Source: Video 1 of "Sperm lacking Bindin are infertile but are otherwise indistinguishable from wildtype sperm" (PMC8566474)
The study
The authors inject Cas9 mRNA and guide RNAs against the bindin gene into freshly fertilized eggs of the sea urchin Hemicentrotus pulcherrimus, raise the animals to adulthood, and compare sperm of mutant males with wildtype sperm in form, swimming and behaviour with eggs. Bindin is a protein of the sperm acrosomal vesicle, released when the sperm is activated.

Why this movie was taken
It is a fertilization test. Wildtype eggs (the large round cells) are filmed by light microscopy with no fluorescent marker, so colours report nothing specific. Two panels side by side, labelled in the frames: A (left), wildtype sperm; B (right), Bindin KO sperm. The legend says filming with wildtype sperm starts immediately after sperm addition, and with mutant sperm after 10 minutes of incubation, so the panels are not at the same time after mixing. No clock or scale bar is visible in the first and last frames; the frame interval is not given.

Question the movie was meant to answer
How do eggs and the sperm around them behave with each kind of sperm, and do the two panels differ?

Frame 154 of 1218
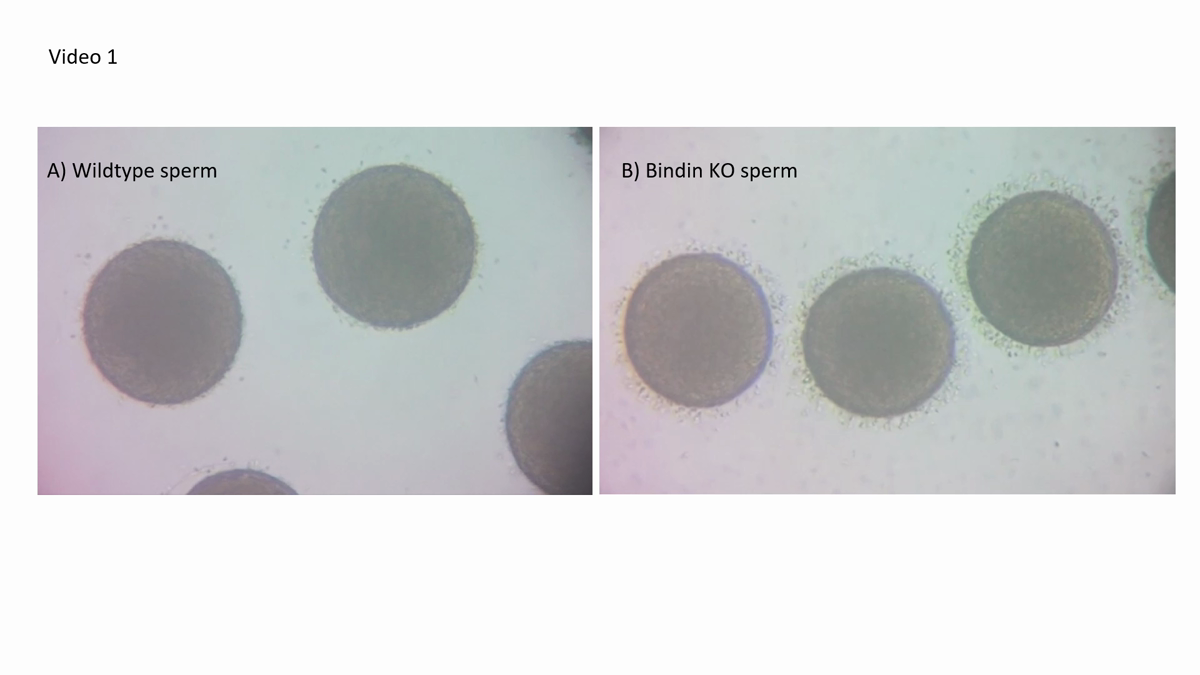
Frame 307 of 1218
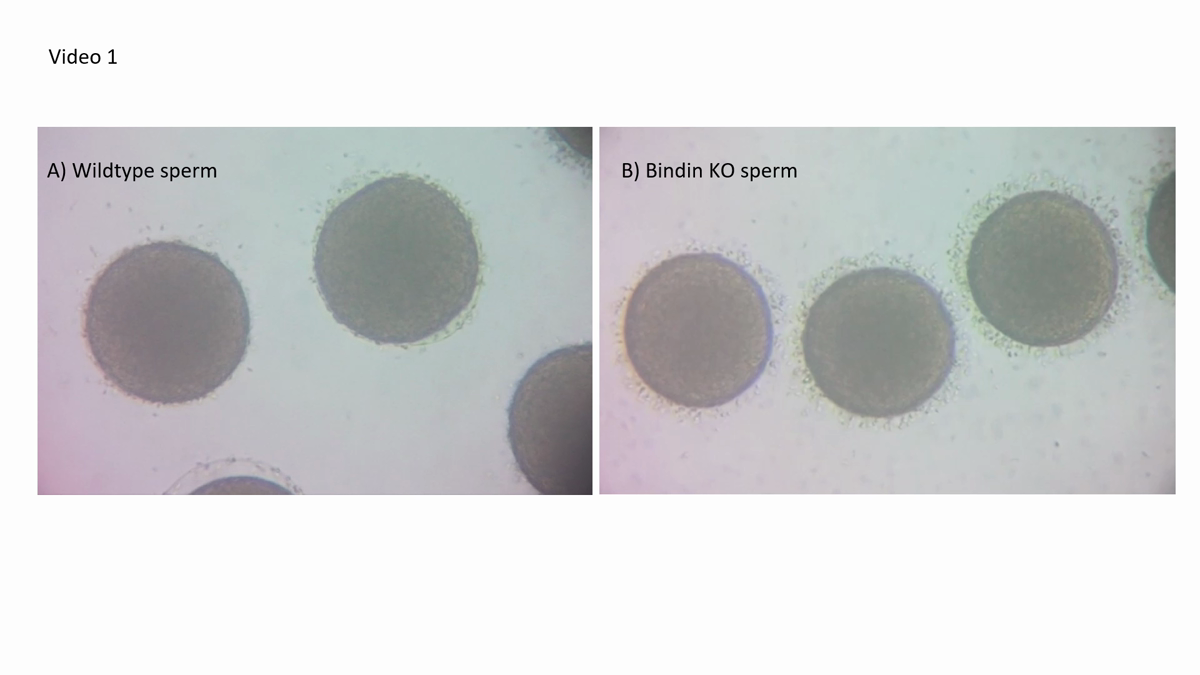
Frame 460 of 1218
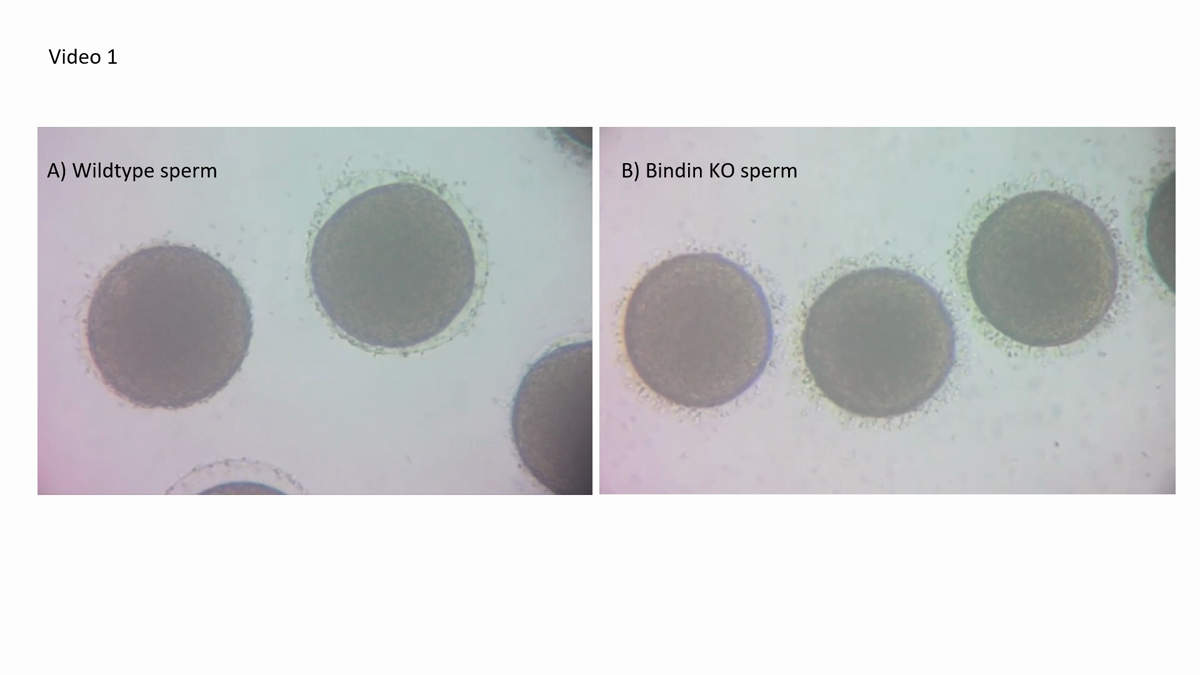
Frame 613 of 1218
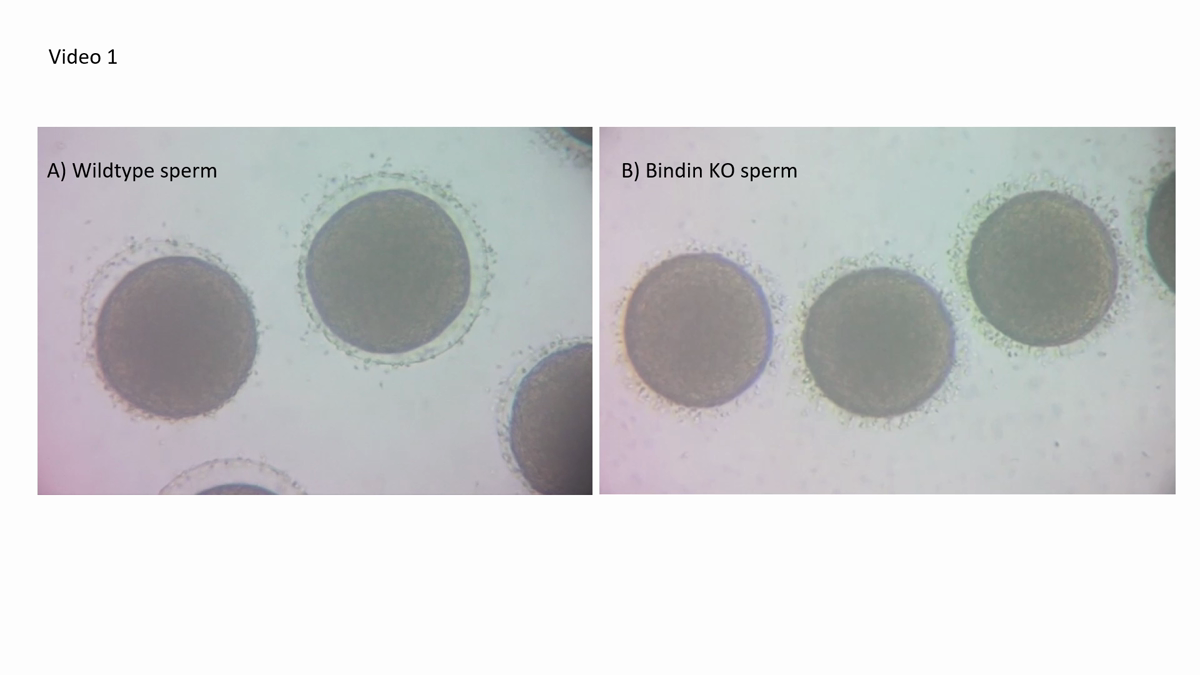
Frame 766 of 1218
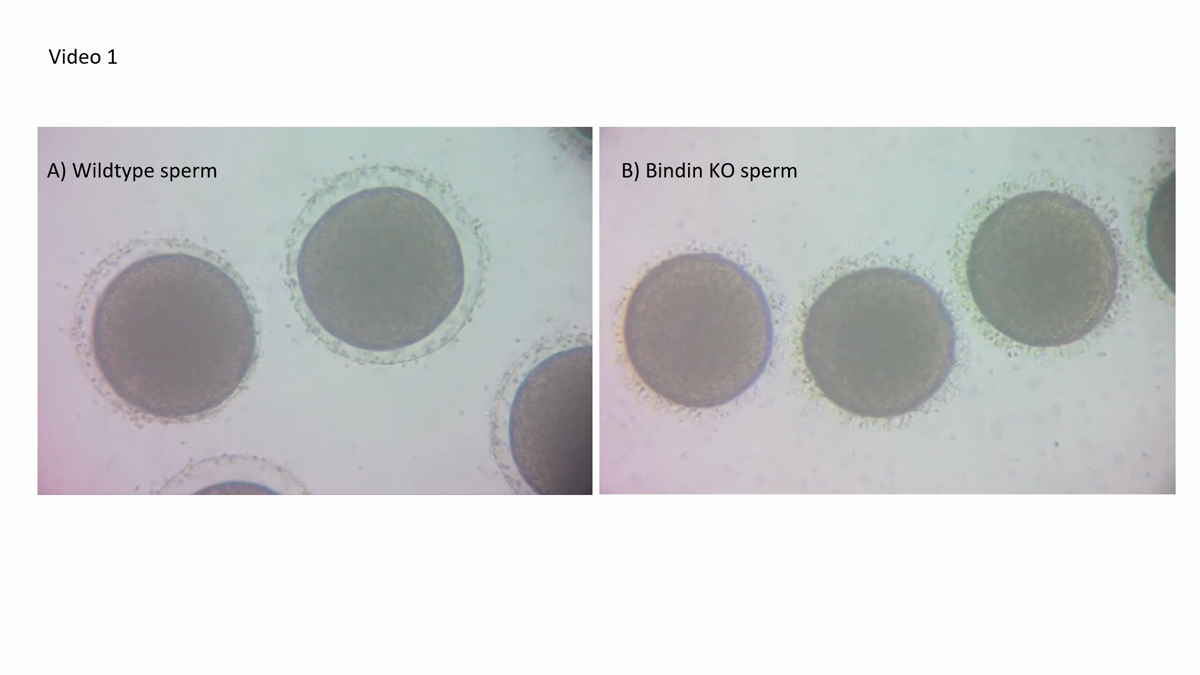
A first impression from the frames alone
One egg raises its vitelline layer at three sites, and the first two lifts sink back. Seen: a small blister on the left flank (about 200-250), then a larger one at the lower left (about 330-440, clear at 348 and 382) that dents the egg, both closing again. A lasting lift starts at the upper left from about 475. Established: fertilization normally triggers a self-propagating calcium wave with cortical granule release, and lifting that spreads and persists. Inference: either (a) successive sperm trigger local granule release that fails to propagate, (b) one pocket of released material migrates under a still-attached layer, or (c) the egg rolls and carries a patch out of profile. Option (a) would be the most novel, a stuttering egg activation.

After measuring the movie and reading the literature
Vanishing egg blisters may be a rolling egg
In two of two fully visible sea urchin eggs given normal sperm, the egg's coat bulges at one place, the bulge disappears, and the coat then lifts elsewhere; the eggs appear to roll at the time, so ordinary coat lifting turning in and out of view is the likelier reading, though this is not proven for the first bulge.

First, what could not be tested: no patch could be followed across the egg face, no calcium signal exists, and the test for rolling did not reach significance around the first bulge once the bulge itself was left out.

When a sperm activates a sea urchin egg, granules under the surface open and the vitelline layer lifts, normally spreading from one point over the egg (established). The first reader saw one egg lift at the left, close, lift at the lower left, close, then lift for good at the upper left.

The bulges are real. The egg edge dents by about 4 px below its earlier position at 175 degrees (peak frame 208) and about 5 px at 235 degrees (peak frame 367), each under a raised layer, and each dent is gone within 20-40 frames. The same happens in 2 of 2 wildtype eggs fully in view and in 0 of 3 knockout-panel eggs, which is a limited control because those eggs are never activated. The second wildtype egg also has an early shallow dent without a raised layer, so dents alone mean little. The third lift is not clearly separate: the raised layer of the second slides round the rim into it.

Do the bulges sink back? Probably not, at about 60%. The egg spins 60 degrees in plane by frame 300, but that is the wrong direction to explain the moving site. It also rolls out of the picture plane. As the second bulge leaves, rim texture gives a roll axis at 165-173 degrees, also with the bulge left out, and a pale mark gives 171. The second bulge lies far from that axis and should turn out of view; the lasting lift lies near its end and should stay. Before any bulge the rim gives 58-61 degrees and soon after the mark gives 52-54. Against this, the early axis weakens to 71-75 degrees without significance when mark and bulge are excluded, a still egg shows faint anisotropy too, and the first bulge needs about 1 degree per frame while the mark gives 0.5-0.7.

Seen: bulges, spin, late roll, and near-continuity of lifts two and three. Untested: that bulges one and two are the same lift. Local collapse or a shifting fluid pocket remains possible.

The paper reports only that envelopes form. A local, dented first stage is described in another urchin, and sperm-turned eggs in mice. The vanishing alone would be new, and rolling can explain it. A calcium indicator in an immobilised egg would decide.

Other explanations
Option (a), repeated local activation that fails to spread: about 15%. For: blister 1 closes with almost no shift of its centre, nothing is seen at the rim for about 90 frames, and roll is not secured at that moment. Against: dent and dome of blister 2 do not fall together, lifts two and three join, rolling exists before and after. No calcium or granule signal exists.

Option (b), a pocket of released material shifting under an attached layer: about 15%. For: the second lift moves to the third site while in-plane spin is about zero. Against: the late out-of-plane roll can move the profile by itself.

Several sperm each starting a normal lift, on a rolling egg: about 8%. Not excluded; hidden faces are unseen.

Noise, focus change or other cause: about 2%. Dent plus raised layer is many times baseline variation, confined to one sector, and no frame jump coincides.

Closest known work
Nearest: PMC8700669 (passages opened), Paracentrotus lividus: by 25 s the layer lifts first around the fused sperm and this partly raised envelope gives a dimple-like surface; by 1 min it covers the egg. Same: local lift with a dent as the normal first stage. Different: the passages report no lift that vanishes. What is left as new is only the disappearance from profile, which rolling can explain.
PMC5335560 (passages opened): bound sperm rotate mouse eggs (the fertilization dance). Same: an egg turning amid sperm. Different: mammal, no envelope lift.
PMC8403831 (passages opened): same group and species; envelope used as a yes/no result.
PMC9100012 (passages opened): envelope and polyspermy in ammonia seawater; no transient blister in those passages.
PMC7016604, PMC9563080: seen in search only.

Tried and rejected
Interior flow and sphere-rotation fit: R2 mostly below 0.4 before the envelope lifts, unusable.
Rim sperm as rotation markers: they turn about -1.5 deg while the cortex beneath turns -23 deg, so they are not fixed to the cortex and cannot test rolling; compression may bias them towards zero.
In-plane spin as sole cause: rejected.
The first version called the two axis measures largely independent; the mark lies near or within the rim band, so the sectors were excluded and the test repeated: it holds late, not early.
Knockout eggs as a strict control: limited, since they are filmed after 10 minutes and are never activated, and their rolling was not measured.
Right-egg dent at frames 1-55 as an extra blister: rejected, no raised layer.
Real speeds: frame interval unknown, none claimed.

